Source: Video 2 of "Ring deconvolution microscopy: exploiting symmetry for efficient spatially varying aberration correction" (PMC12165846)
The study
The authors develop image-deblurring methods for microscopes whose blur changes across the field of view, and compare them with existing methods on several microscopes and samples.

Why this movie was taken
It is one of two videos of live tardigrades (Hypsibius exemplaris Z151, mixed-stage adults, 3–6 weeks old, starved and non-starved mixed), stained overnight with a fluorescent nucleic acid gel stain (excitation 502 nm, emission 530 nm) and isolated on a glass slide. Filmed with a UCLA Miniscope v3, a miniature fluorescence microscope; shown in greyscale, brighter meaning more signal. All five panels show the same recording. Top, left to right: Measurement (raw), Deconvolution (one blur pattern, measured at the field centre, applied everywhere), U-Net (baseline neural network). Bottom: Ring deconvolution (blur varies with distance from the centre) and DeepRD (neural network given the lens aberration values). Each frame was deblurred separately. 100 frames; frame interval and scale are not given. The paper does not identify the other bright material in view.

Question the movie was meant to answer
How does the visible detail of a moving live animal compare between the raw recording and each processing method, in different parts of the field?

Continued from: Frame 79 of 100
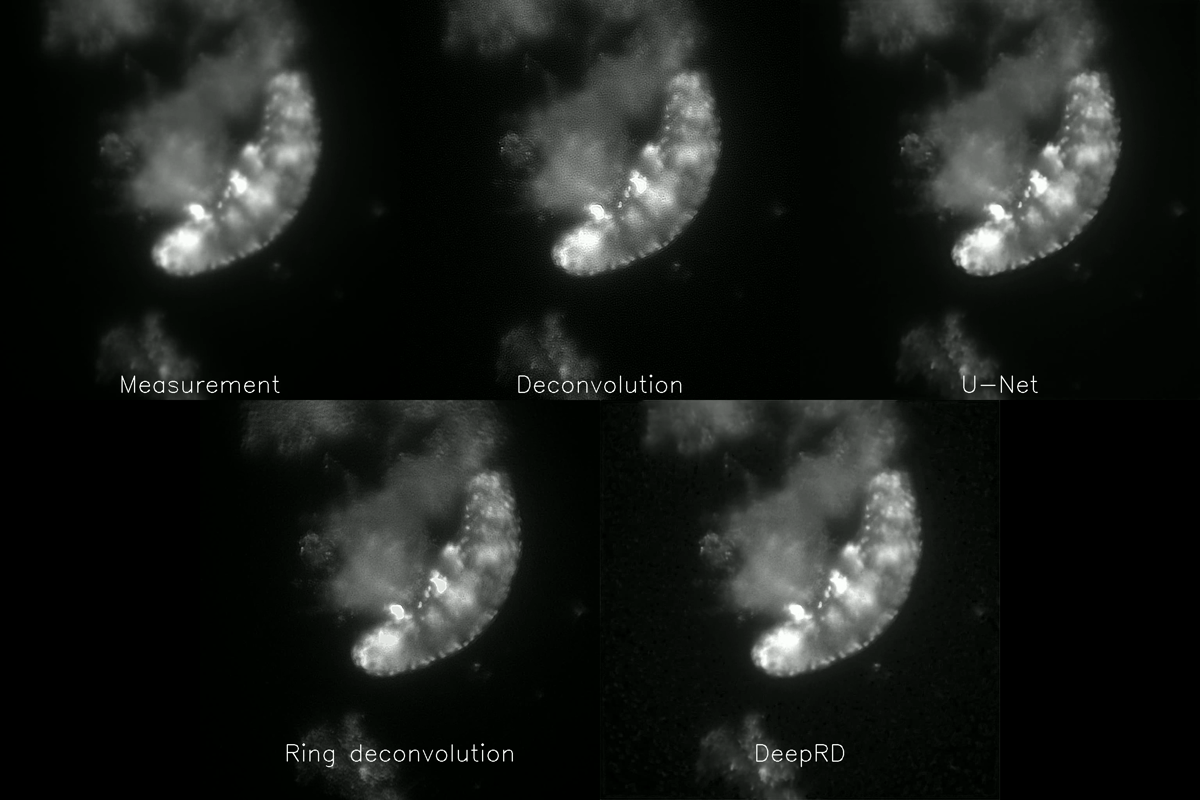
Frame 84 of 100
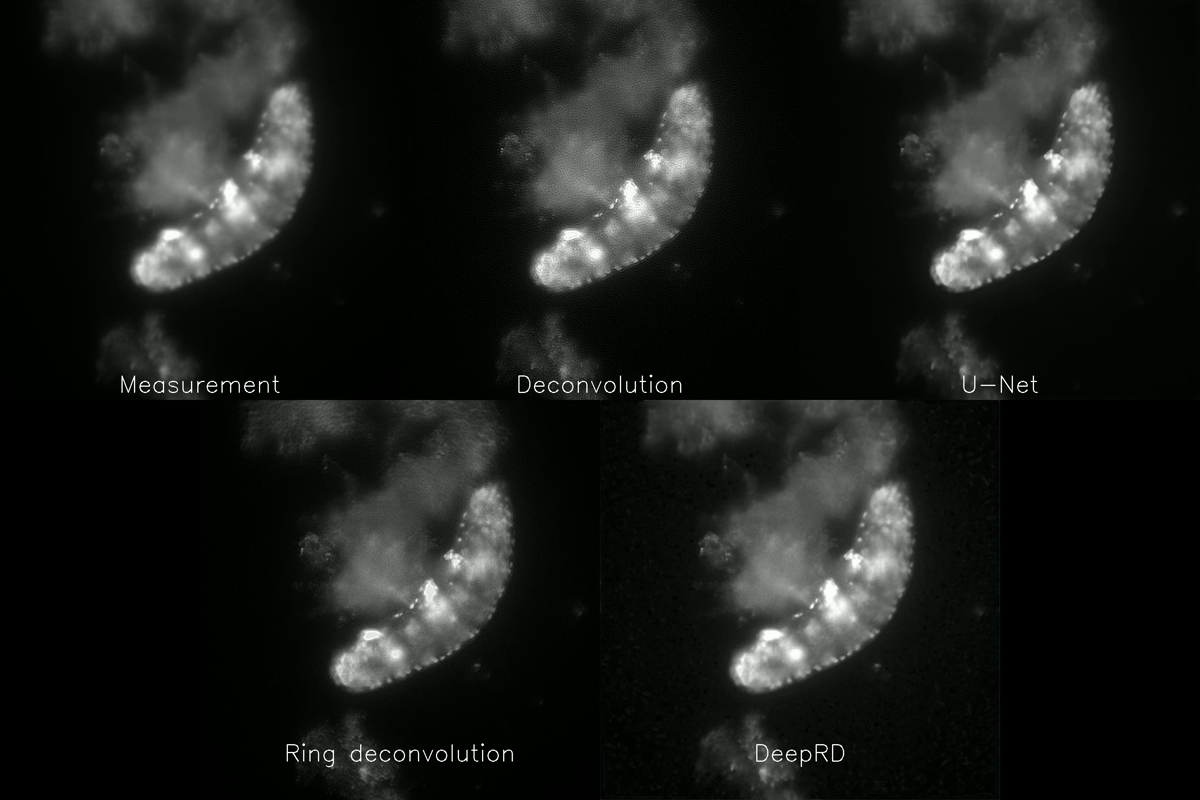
The tardigrade keeps creeping toward its rounded end by shifting its hold from one leg to others. The lower leg stays planted through about frame 81 as the trunk advances, then swings forward at frame 82, lies near the rounded end by frame 84, and widens its gap from the middle leg by nearly half. It moves slightly farther than the end itself, so this is probably a recovery stroke rather than passive carriage. Meanwhile the middle clump drifts only a little, and the upper one settles into a compact spot by frame 82; both probably anchor the sliding trunk.

The upper end tapers and stretches back at frames 80 and 81, then rounds up and draws in by frame 84. Stretch followed by shortening suggests longitudinal muscles haul the rear after the front, perhaps once trailing hind legs let go.

During the swing, a bright column runs from the lower clump into the trunk, then splits into a marginal patch and an interior spot. It could be a foreshortened leg with tissue at its base, or an opposite leg coming into alignment.

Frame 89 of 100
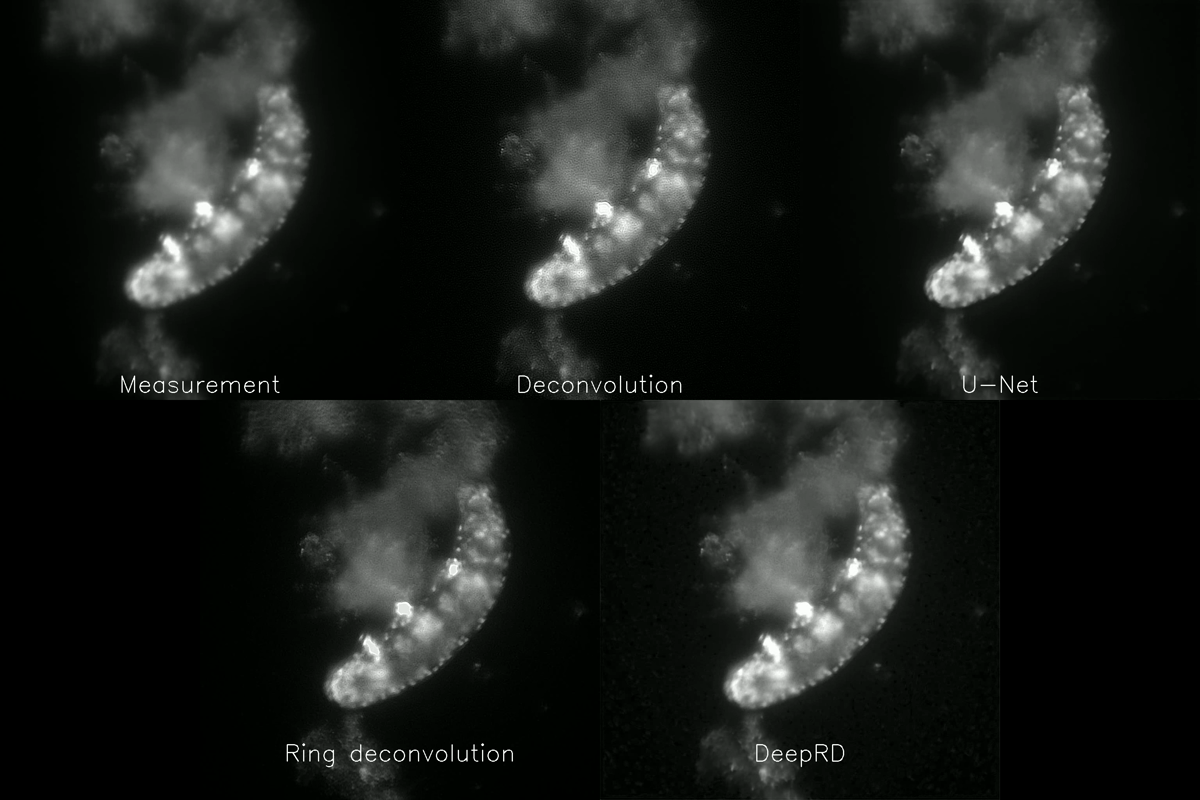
The tardigrade keeps stepping toward its rounded end, but little of the leg work becomes travel. The lower leg completes its forward swing at frame 85, when its clump stands clear of the trunk. It then sweeps steadily back toward the middle leg through frame 89, while the rounded end gains only slightly, mostly in the last step. This is probably a power stroke that slips.

The middle leg folds against the trunk at frames 85 and 86, emerges as a compact clump at 87 and swings toward the rounded end by 88, roughly halving its gap from the lower leg before settling back slightly. The lower and middle legs again take turns, as neighbouring legs on one side usually do in tardigrades (PMC8427173). A single pair of swings in a repeating cycle cannot show which way the wave of steps runs, so the head stays undecided on this evidence.

The upper end draws in through frame 86, then puts out a small granular lobe at its ventral corner and extends back with a ragged tip by 89. This revives the hind-leg idea I had discounted and modestly favours that end as the rear, although a fold or a mouth region remains possible.

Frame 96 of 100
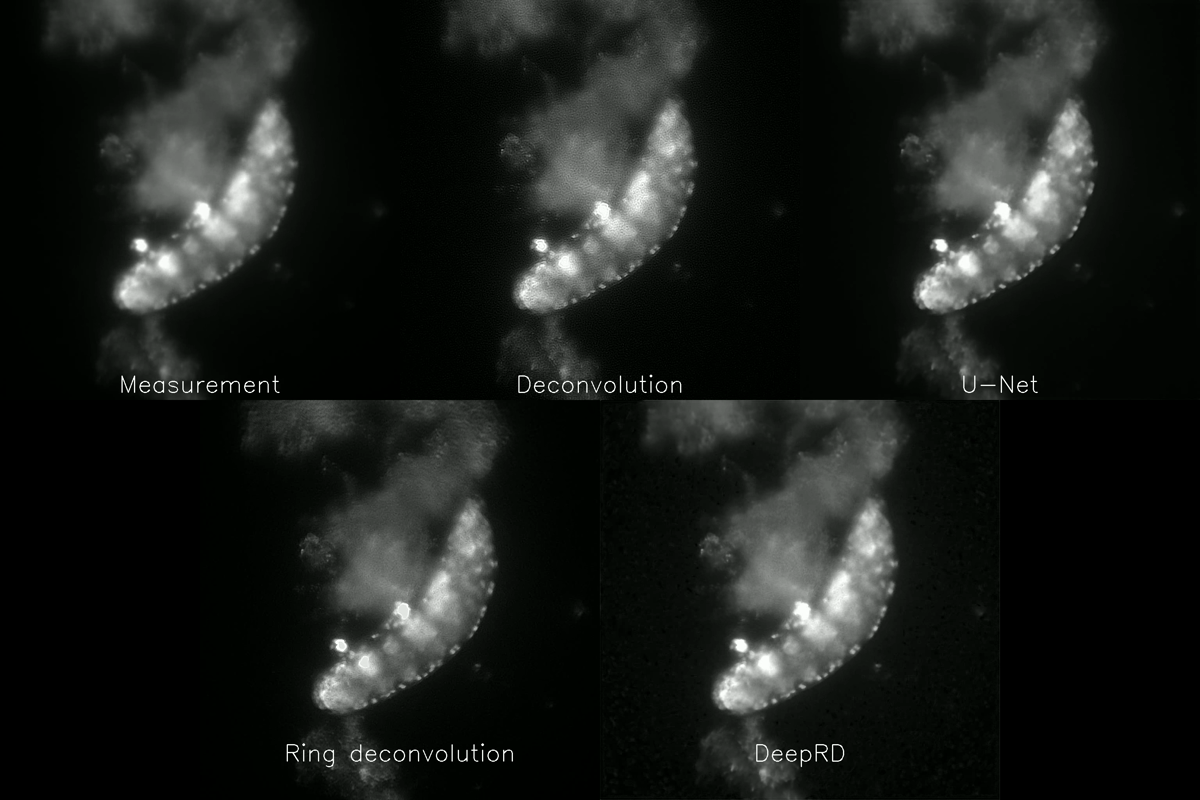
The tardigrade creeps on toward its rounded end as the lower leg completes two quick steps. The leg folds against the trunk at frame 90, reaches toward that end by 91, and is upright again at 92 and 93. It repeats this from 94 and stands well clear by 96. The roughly four-frame repeat resembles the quick stepping of frames 39 to 60, after the slower steps of the main advance, and suggests that the leg muscles have returned to that rhythm.

Small hook-like points project from the leg's tip at frames 92, 93 and 96, moving with it and visible in the raw recording too. They are probably claws, although stuck material is possible.

The middle clump stays nearly fixed while the rounded end gains about a twentieth of body length and the upper end draws in slightly more, so that leg is probably the main foothold. The upper clump blurs into the trunk at frame 91, sharpens at 93 and blurs again by 95, as a lifting leg or rolling trunk would.

As the lower leg reaches out, an interior spot separates from it both times, as in the earlier swing. It could be leg-base tissue or the opposite leg moving out of phase. The upper end's ragged lobe gives way to a smooth taper, leaving hind legs there unconfirmed.

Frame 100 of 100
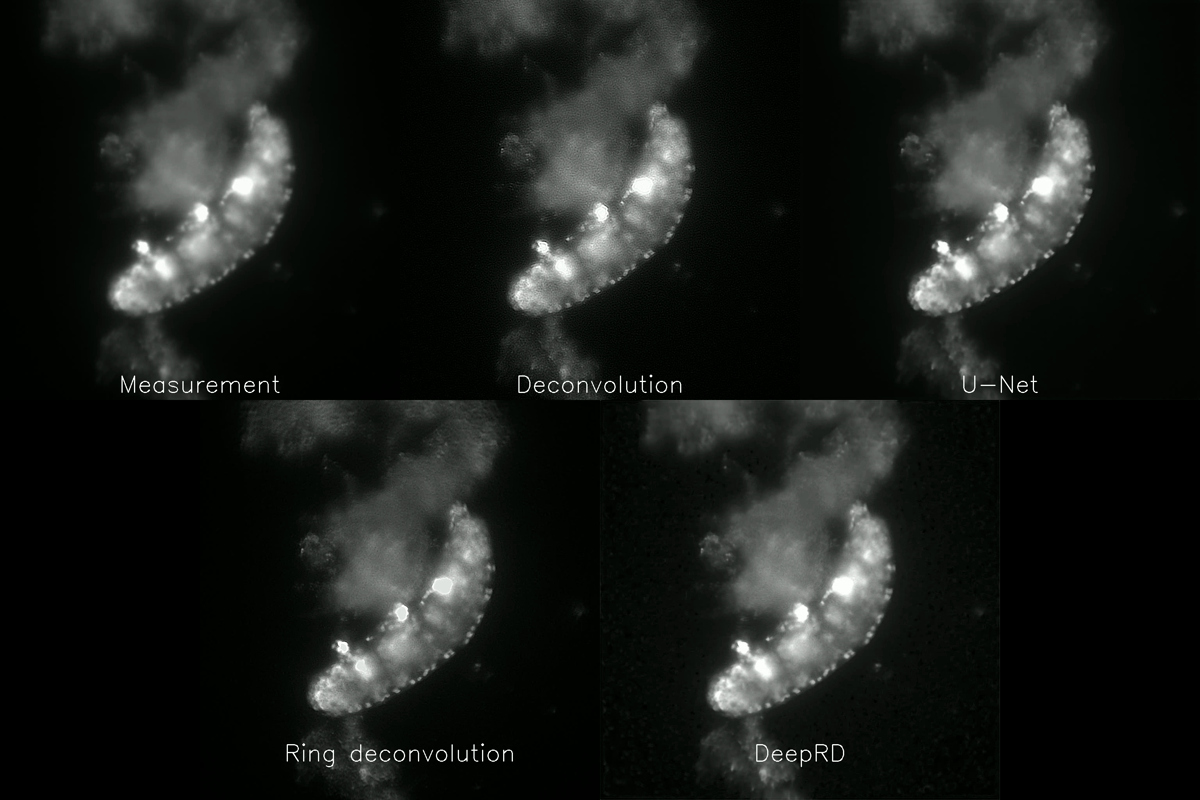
The tardigrade ends the recording still walking, with its lower leg taking another quick step. The leg swings back at frame 97, merges with the trunk at 98 and stands clear again at 99. Folding near frames 90, 94 and 98 strengthens the case for a roughly four-frame rhythm driven by leg muscles. Hook-like points, probably claws, show again at the leg's tip whenever it stands clear. The middle clump stays almost fixed while the rounded end gains only a sliver, so it probably remains the main foothold.

The upper clump condenses at frame 98 from a diffuse patch into an intense oval and stays compact. This is probably a leg turning end-on or entering focus, rather than a rise in staining. A row of puncta then appears along the ventral wall between it and the middle clump.

The upper end draws inward and bends ventrally, and by frame 100 its granular lobe is back. Recurrence favours retractable hind legs over debris and modestly supports the rounded end as head, though a fold or mouth region remains possible. The animal never forms a tun during the recording.

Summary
A tardigrade moves by combining longitudinal trunk muscles, leg muscles and the pressure of its body fluid, which stiffens the soft cuticle in place of a skeleton. This hydrated animal never formed a tun. It shortened and curled ventrally (frames 3–18), held that curl until about frame 25, then bent sharply dorsally (frames 27–35), with its upper trunk nearly still. It stretched out again by frame 43, probably as dorsal muscles relaxed and fluid pressure re-extended the trunk.

From about frame 39 the lower leg, and from about 45 the middle leg, swung independently of the trunk. The lower leg reached toward the rounded end every three to four frames until frame 60, with little lasting progress. Creeping toward the rounded end followed, clearest in frames 73–84, as the trunk slid past nearly fixed legs and lower-leg steps became longer and less regular. The lower leg then returned to a step about every four frames (90–98).

Travel, and the middle leg swinging just before the lower one at frames 45–57, modestly favour the rounded end as head, but no mouth or eyes were resolved. Hook-like points on the lower leg after frame 92 are probably claws. Muscles, contact forces and fluid pressure are inferred, not seen.

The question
The movie answers this partly. Raw frames already show the legs, the probable claws and the brightest puncta, including the dorsal row at frame 100. All four methods raise the fine contrast of that wall: by over a third with U-Net and ring deconvolution, and by about a sixth or less with DeepRD and single-pattern deconvolution. The stationary haze beside the animal is a partial control. There, single-pattern deconvolution adds grain that changes from frame to frame, about eight times the raw flicker, so it is noise. Ring deconvolution and DeepRD add about three times the raw flicker and U-Net little. DeepRD also mottles the dark background. Ring deconvolution gives the legs crisp edges but streaks the upper trunk and haze near the field edge (frames 1 and 31), so its detail there is doubtful. No method rescues thick or out-of-focus tissue (frame 31). Without a sharp reference or scale, the movie cannot show which added detail is real, or rank accuracy across the field.

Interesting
First, the leg clumps are often the brightest structures in the animal, with some clipped at the display limit. They could be dense nuclei of claw glands or leg ganglia, glow from the claws themselves (claws can autofluoresce, PMC11946113), or microbes and debris. I am confident they are on or in legs, but unsure of their content. Confocal imaging with a second DNA dye, an unstained control and a bacterial probe would separate these.

Second, the lower leg steps fastest when the animal gains little ground and more slowly when it advances. In normal walking, tardigrades speed up by shortening the time each foot stays down (PMC11410187), so quick stepping without travel probably means slipping. I am fairly sure of the fast rhythm, if faster steps were not missed between frames, and less sure of the cause. Timed video of all eight legs on glass and on soft gel would test it.

Third, granular patches repeat between the leg pairs, near the midline (frames 36–47), and are probably trunk ganglia, which lie ahead of each leg pair in other tardigrades (PMC4015553). I am moderately confident; a nerve marker would test it. The regular row of puncta along the back (frames 76 and 100) may be epidermal nuclei. A second animal filmed in the same study also has rows along its margin, which makes chance surface particles less likely.

